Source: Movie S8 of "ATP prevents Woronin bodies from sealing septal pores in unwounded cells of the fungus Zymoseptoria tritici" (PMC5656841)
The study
Cells of this filamentous fungus are separated by septa, each with a small central pore. Woronin bodies are small peroxisome-derived organelles found near these pores and linked to protecting the hypha after injury. The authors rupture single cells with a 405-nm laser pulse and study Woronin bodies by live imaging and electron microscopy.

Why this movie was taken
It is part of the description of Woronin bodies after wounding. Cells express ZtHex1-eGFP, a major Woronin body protein fused to green fluorescent protein, shown in greyscale (brighter means more signal). Weaker signal also occurs in the cytoplasm. Four independent experiments, #1 to #4, are side by side, each showing the region around one septum. The frame label places the injured cell at the bottom; the caption says left, apparently for another orientation. The clock shows seconds and milliseconds after wounding, 00.000 to 22.370, about 0.15 s per frame (150 frames). Scale bar 1 µm.

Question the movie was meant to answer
How does the ZtHex1 signal at the septum behave, in shape, position and brightness, after the neighbouring cell is ruptured, and does this differ between experiments?

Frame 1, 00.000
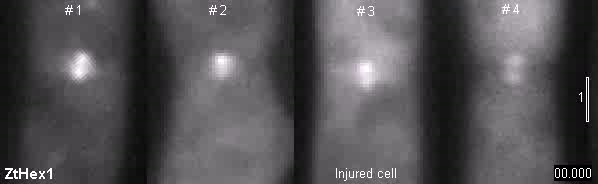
Each panel shows two neighbouring cells of a *Z. tritici* hypha that share a septum, whose single small pore normally lets cytoplasm pass between them. That continuity becomes a danger when one cell bursts, because turgor can drive the survivor's contents out through the pore. In this fungus three or four Woronin bodies of about 130 nm sit irregularly around a pore of about 40 nm, and after wounding they plug it, mostly from the intact side (PMC5745230). With the lower cell ruptured by the laser, the experiment asks whether ZtHex1 at the septum shifts, changes shape or brightens, and how uniformly.

At time zero, ZtHex1 is already concentrated at the septal region in all four experiments, consistent with Woronin bodies stationed there beforehand. Experiment #2 has one compact focus. The foci in #1 and #3 are stretched along the hyphal axis, as though bodies on both sides of the septum were blurred together, and #4 has two separate foci in line along the axis, only slightly brighter than the cytoplasm, probably one on each side. In companion recordings, such pairs flank the membrane-labelled septum. Each focus is near the resolution limit, so it could contain several Woronin bodies, and the pore itself is not resolved. Weaker cytoplasmic signal persists in the lower cells, so they have not visibly emptied. In #3 and #4 the upper cell is somewhat brighter, which may reflect early loss below or simply unequal expression. No pore is demonstrably sealed yet.

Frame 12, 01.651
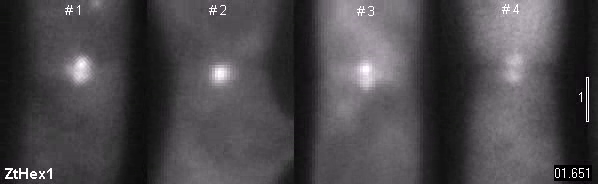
In experiment #2, the pressure imbalance has probably begun to act on the septum. Its ZtHex1 focus stays almost still for the first 0.6 s, then moves steadily toward the injured cell, covering about 0.25 µm by 1.65 s and becoming rounder and more compact. Over the same time the cytoplasmic signal falls by roughly a quarter in the injured cell and by nearly a fifth in the cell above, so the injured cell has as yet lost only a little more than its neighbour. The focus is therefore displaced before most of the injured cell's contents have gone. The survivor's turgor could be pushing Woronin bodies into the pore, or bowing the whole septum with the organelles attached. The wall is not resolved well enough to separate these, and the hypha shifting as the injured cell deflates could contribute.

The response is uneven: the focus in #1 shifts less than 0.1 µm the same way, #3 barely moves, and the two foci in #4 remain separate. Brightening of the foci in #1 to #3 cannot be judged, because each sits at the top of the display range throughout. Nothing here shows more ZtHex1 being recruited, and sealing remains unproven.

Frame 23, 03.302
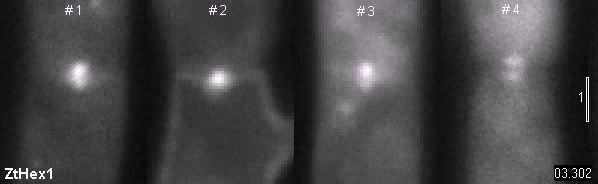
In experiment #2, the injured cell loses much of its remaining soluble ZtHex1. Its interior darkens mainly after about 2.4 s, leaving a faint outline along the septum and side walls, probably residual peripheral cytoplasm or signal from the wall itself. The cell above also dims, by about a quarter against roughly two fifths below. Some of the survivor's cytoplasm may be escaping through the pore, although a brighter focus would also make the rest of the panel look dimmer. The two cells diverge, which fits restricted flow through the pore but not yet a seal.

The ZtHex1 focus in #2 moves roughly another 0.1 µm toward the injured cell, more slowly than before. Once the septum becomes visible at about 2 s, its edges travel the same way by nearly as much as the focus, which sits level with the septum or just beyond it on the injured side. Much of this late movement is therefore probably the septum or hypha carrying its Woronin bodies. Central bowing or entry into the pore could account for the earlier, faster movement, when the septum could not be seen.

The focus in #1 now moves the same way by a similar distance. In #3 it stays nearly in place, and in #4 the pair remains distinguishable, with cytoplasm retained in both lower cells.

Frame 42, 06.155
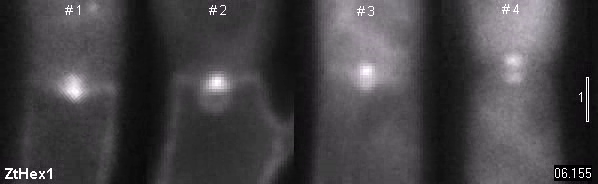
In experiment #2, a small amount of cytoplasm probably escapes from the surviving cell through the pore and is held in a membrane. A faint rounded bulge appears under the ZtHex1 focus on the injured side by 3.75 s, grows from about 0.6 to 0.8 µm across and ends with a brighter rim, suggesting a bleb. If so, the plug was not yet tight. Residual membrane in the injured cell resealing there is an alternative. The cell above stops dimming at about 4.4 s, which would fit a tightening plug. The focus creeps about 0.1 µm toward the wound together with the septal edges, so it remains at the septum.

In #1, the injured cell, which began to dim gradually at about 2 s, now loses most of its soluble ZtHex1, leaving outlined walls, while the cell above keeps its signal. Its focus moves another 0.3 µm or so toward the wound, slowing after about 5.25 s. The visible septum shifts nearly as far, so much of this is probably septal or hyphal displacement rather than Woronin bodies entering the pore.

The focus in #3 stays put, though a faint body below it drifts away and disappears, perhaps out of focus. The pair in #4 persists, and both lower cells still retain cytoplasm.

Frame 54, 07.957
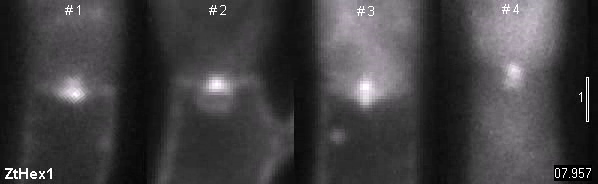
The injured cell in #3 now empties, and its septum responds as the pressure difference presumably builds. Its ZtHex1 focus moves about 0.4 µm toward the wound, starting just after 6.3 s and mostly done by 7.1 s, while soluble ZtHex1 below the septum falls steeply between about 6.6 and 7.6 s and the cell above stays bright. The displacement thus slightly leads the loss of cytoplasm, as it would if turgor falls before the contents have drained. The surviving cell's lower border also shifts and ends up convex toward the injured side, with its middle about 0.1 µm beyond its edges. This favours a bowing septum carrying its Woronin bodies, though entry into the pore could add to it. A small ZtHex1-positive body comes into view in the emptied cell, perhaps a peroxisome, a stray Woronin body or trapped cytoplasm.

In #4, the pair holds its spacing until about 7.4 s, then the upper focus moves roughly 0.2 µm toward the lower and they nearly merge. This may be a Woronin body of the surviving cell being drawn into the pore, just before the injured cell begins to dim at about 8 s.

The foci in #1 and #2 creep less than 0.1 µm. The bulge in #2 widens slightly to about 0.9 µm but stops deepening, so any leak there has probably slowed.

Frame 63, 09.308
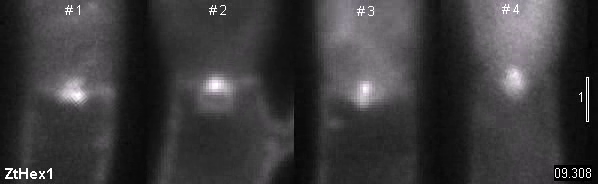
In experiment #4, the injured cell now loses much of its soluble ZtHex1, so all four injured cells have drained at least in large part, but at different times after the pulse. It dims steadily from about 8.1 s to the end of the interval, while the cell above stays bright. As the contrast across the septum sharpens, the merged ZtHex1 focus moves just over 0.1 µm toward the wound and remains a single spot stretched along the hyphal axis. Pressure from the survivor is probably pressing the Woronin bodies together at the pore, but a bowing septum could carry them the same way. A spot that brightens as two foci merge does not show recruitment of ZtHex1.

In #3, the focus stays put. The surviving cell dims modestly, but the emptied cell dims in step, so this is a fluctuation in the image rather than evidence of leakage. The small body in the emptied cell drifts toward the septum and fades without joining the focus.

The foci in #1 and #2 hold. The bulge in #2 also persists without growing, consistent with little further outflow there.

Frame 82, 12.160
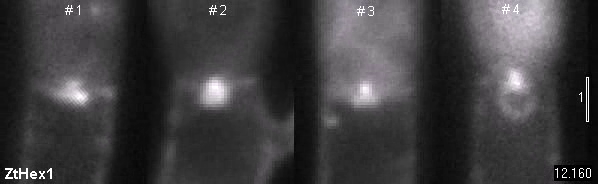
In experiment #4, the surviving cell probably pushes a membrane-bound balloon through the septal pore as its neighbour finishes draining. A shoulder appears below the ZtHex1 focus on the injured side by about 9.8 s, becomes a ring with a dim centre by about 10.2 s and reaches roughly 0.6 µm from rim to rim. In a companion recording from the same study, a similar ring on the drained side of a septum also carries the plasma membrane syntaxin Sso1, so the wall here is probably plasma membrane, with a thin ZtHex1-containing layer along it. Resealing membrane left in the injured cell is an alternative source. The focus stays at the septum as a compact spot.

In #2, the bulge changes: after about 10.8 s it brightens more than twofold and contracts from about 0.9 to 0.6 µm across, until it and the focus look like one round body. The brightest point itself barely shifts. Woronin body material may have been pushed through the pore into the bulge, or the bulge may have partly collapsed; tilting or refocusing could contribute.

The focus in #3 gains a broader base, perhaps a small bulge, and the small body below persists, so its earlier fading was probably a focus change. The survivors in #3 and #4 remain bright, arguing against rapid outflow. #1 changes little, apart from a weaker second spot that becomes distinct where the septum meets the side wall.

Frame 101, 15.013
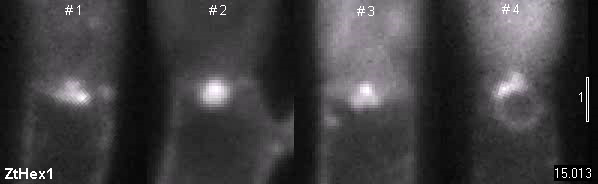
In experiment #4, material probably still passes through the septal pore, so the plug there is not yet tight. The balloon on the injured side grows steadily from about 0.6 to 0.9 µm across, roughly a threefold volume increase if it is spherical, and stays in contact with the ZtHex1 focus. That favours a balloon fed from the surviving cell over passively resealed membrane, although a vesicle swelling osmotically remains possible. Its centre stays dimmer than the survivor's cytoplasm, so it probably holds vacuole or ZtHex1-poor fluid.

As the balloon widens, the focus in #4 changes shape. From about 13.5 s a lobe extends sideways toward the wound along the balloon's shoulder, and by 15 s it is brighter than the part left behind. A Woronin body may be slipping out of the pore or being pushed aside, or ZtHex1 may be spreading along the balloon's wall. In the companion recording with Sso1, ZtHex1 likewise becomes a crescent on the septal face of the balloon. Brightening of the lobe alone does not show recruitment.

The base of the focus in #3 broadens further, to about 0.75 µm, while its upper part stays narrow, and the focus in #1 widens by about 0.1 µm along the septum. Spreading of ZtHex1 is therefore not limited to #4. The rounded body in #2 holds.

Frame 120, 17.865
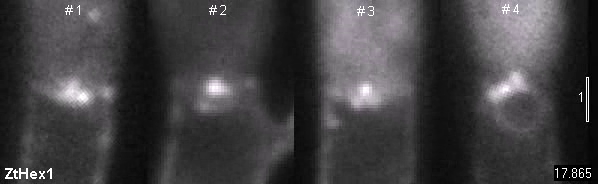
In experiment #4, the balloon keeps filling, so the pore is probably still leaking. It grows from about 0.9 to 1.1 µm across; the diameter rises more slowly than before, but if it is spherical the volume still increases at about the same rate, roughly 0.1 µm³ per second. That is a trickle compared with the contents of the surviving cell, so the survivor's brightness would hardly reveal it. The ZtHex1 lobe extends another 0.1–0.2 µm along the balloon's shoulder, suggesting that Woronin bodies are being spread aside or that ZtHex1 is spreading along the balloon's wall.

In #2, the bulge re-expands, so its union with the focus was temporary rather than a permanent merger. From about 15.6 s the round body opens out again to nearly 0.9 µm across and dims, leaving a small bright focus that stays beside the septum with a faint, rim-like body below it, brighter on one side. The bulge may be refilling after a partial collapse; rotation or a focus change could also contribute.

The foci in #1 and #3 remain at their septa, and the survivors keep their cytoplasmic signal, which argues against rapid leakage without proving complete seals.

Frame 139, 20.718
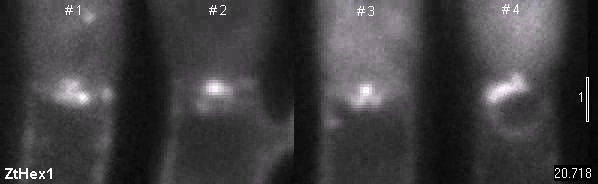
In experiment #4, the balloon continues to fill from the survivor or to swell, while Woronin bodies move little further at any septum. It widens from about 1.1 to 1.25 µm, a volume increase of about half if it is spherical, with its far edge advancing gradually by about 0.1 µm. The plug there is therefore probably still not tight. The ZtHex1 signal spanning the septal region and the balloon's shoulder evens out into one continuous, slanted bar, but barely lengthens. The Woronin bodies there are probably packed side by side or settling against the balloon, although slight rotation would look similar and the bar's evenness does not show recruitment.

The foci in #1 to #3 hold position. In #2 the bulge persists without growing further and is brightest on one side, while the focus stays beside the septum. The survivors in #3 and #4 dim only mildly, which could be bleaching, a change in overall image brightness or slow leakage. The three other septa thus appear close to a pressure balance, whereas #4 does not yet.

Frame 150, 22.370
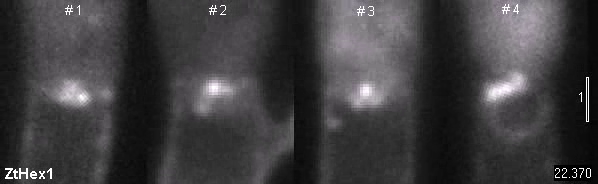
By the end, the pressure across all four septa may be close to balanced, since the ZtHex1 foci stay where they were and the balloon in #4 levels off at about 1.25 µm. Its slanted bar of Woronin bodies keeps its length and position. With less than 2 s observed, a tighter plug, equal pressures or simply slower filling would all fit this pause.

In #2, the bulge below the focus keeps its one-sided, lobed appearance. The lobe looks sharper in the last frames, but it varies in the same way over preceding seconds, so this is no new event; it may hold trapped Woronin body material or be the brighter edge of the bulge's wall.

The survivors in #1 and #3 retain soluble ZtHex1. A small body in #1's surviving cell flickers in and out of view without approaching the septum, probably by crossing the focal plane. Across experiments, ZtHex1 stays septal but shifts and deforms to different extents after wounding. Retained cytoplasm is consistent with effective, though not always watertight, plugging; the pore itself is never resolved.

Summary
Neighbouring hyphal cells share cytoplasm through a septal pore, so when one bursts, the survivor's turgor can drive its contents out. ZtHex1 marks Woronin bodies, which plug the pore after wounding, in *Z. tritici* mostly from the intact side (PMC5745230). ZtHex1 is already at all four septa at 00.000. The injured cells then lose their soluble ZtHex1 at different times: mainly 1.2–4 s in #2, gradually over 2–7 s in #1, 6.6–7.6 s in #3, and 8.1–10.5 s in #4. Each septal focus moves toward the wound, starting slightly before most of the cytoplasm is lost, probably because the survivor's pressure bows the septum, pushes Woronin bodies into the pore, or both. Shape changes follow. A bulge appears beneath the focus in #2 from 3.75 s, and a ring forms in #4 by 10.2 s and keeps growing, from about 0.6 µm at 12.160 to 1.25 µm at 20.718. The ZtHex1 there becomes a slanted bar, and #1 and #3 broaden. The survivors in #1, #3 and #4 keep most of their cytoplasmic signal to 22.370, consistent with plugging. The survivor in #2 dims by about 40% relative to its focus in the first 4 s, then levels off, which may be early leakage or a brighter focus.

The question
The movie answers this partly. Position is clearest: between 00.000 and 22.370 the signal shifts about 0.65 µm toward the injured cell in #1, 0.6 µm in #2 and 0.5 µm in #3, and about 0.3 µm in #4 before its lobe extends, yet stays septal; most of this is complete by 09.308. Where the septum can be seen, in #1 and #2, its edges travel nearly as far, so much of the shift is septal or hyphal displacement. Shape differs: #1 widens along the septum, #2 gains a bulge that contracts and reopens (12.160, 17.865), #3 a broader base, and two foci in #4 merge, then become a bar (09.308, 17.865, 22.370). Brightness is least certain. The foci in #1 to #3 sit at the top of the display range throughout, so gains there cannot be judged. In #4 the septal signal roughly doubles relative to the survivor's cytoplasm, mostly from the merging of the foci at about 7.5 s onward; refocusing, crowding or recruitment could explain it. Pore entry and sealing are unresolved.

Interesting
The injured cells drain several seconds apart, and in each the septal focus completes half of its main move about 0.3–1 s before half of the cytoplasm is lost. This could mean that a fall in turgor, rather than the laser pulse itself or the bulk outflow, sets when Woronin bodies are displaced. I am fairly sure of the order, less of the cause. Imaging a soluble red protein and a septal wall stain with ZtHex1, while varying external osmolarity, would test it.

The ring in #4 is probably a balloon fed through an incompletely plugged pore. If it is spherical, it fills at a nearly constant 0.1 µm³ per second from 12 to 21 s, too little to show as dimming of the survivor. In a companion recording a similar ring carries the plasma membrane syntaxin Sso1. My confidence is moderate; an osmotically swelling vesicle or resealed membrane remains possible. A vacuole marker, plus a photoconverted protein in the survivor only, would show its contents and source, and a *hex1* mutant would show whether leakage increases.

ZtHex1 spreads or rearranges after drainage in #1, #3 and #4, and in the companion recording it forms a crescent along the balloon. The plug may be several Woronin bodies that reorganise under load, or ZtHex1 may spread along the balloon's membrane. My confidence is low because one focal plane cannot exclude rotation. Fast volumetric imaging with photoconverted septal ZtHex1, followed by correlative electron microscopy, would separate these.

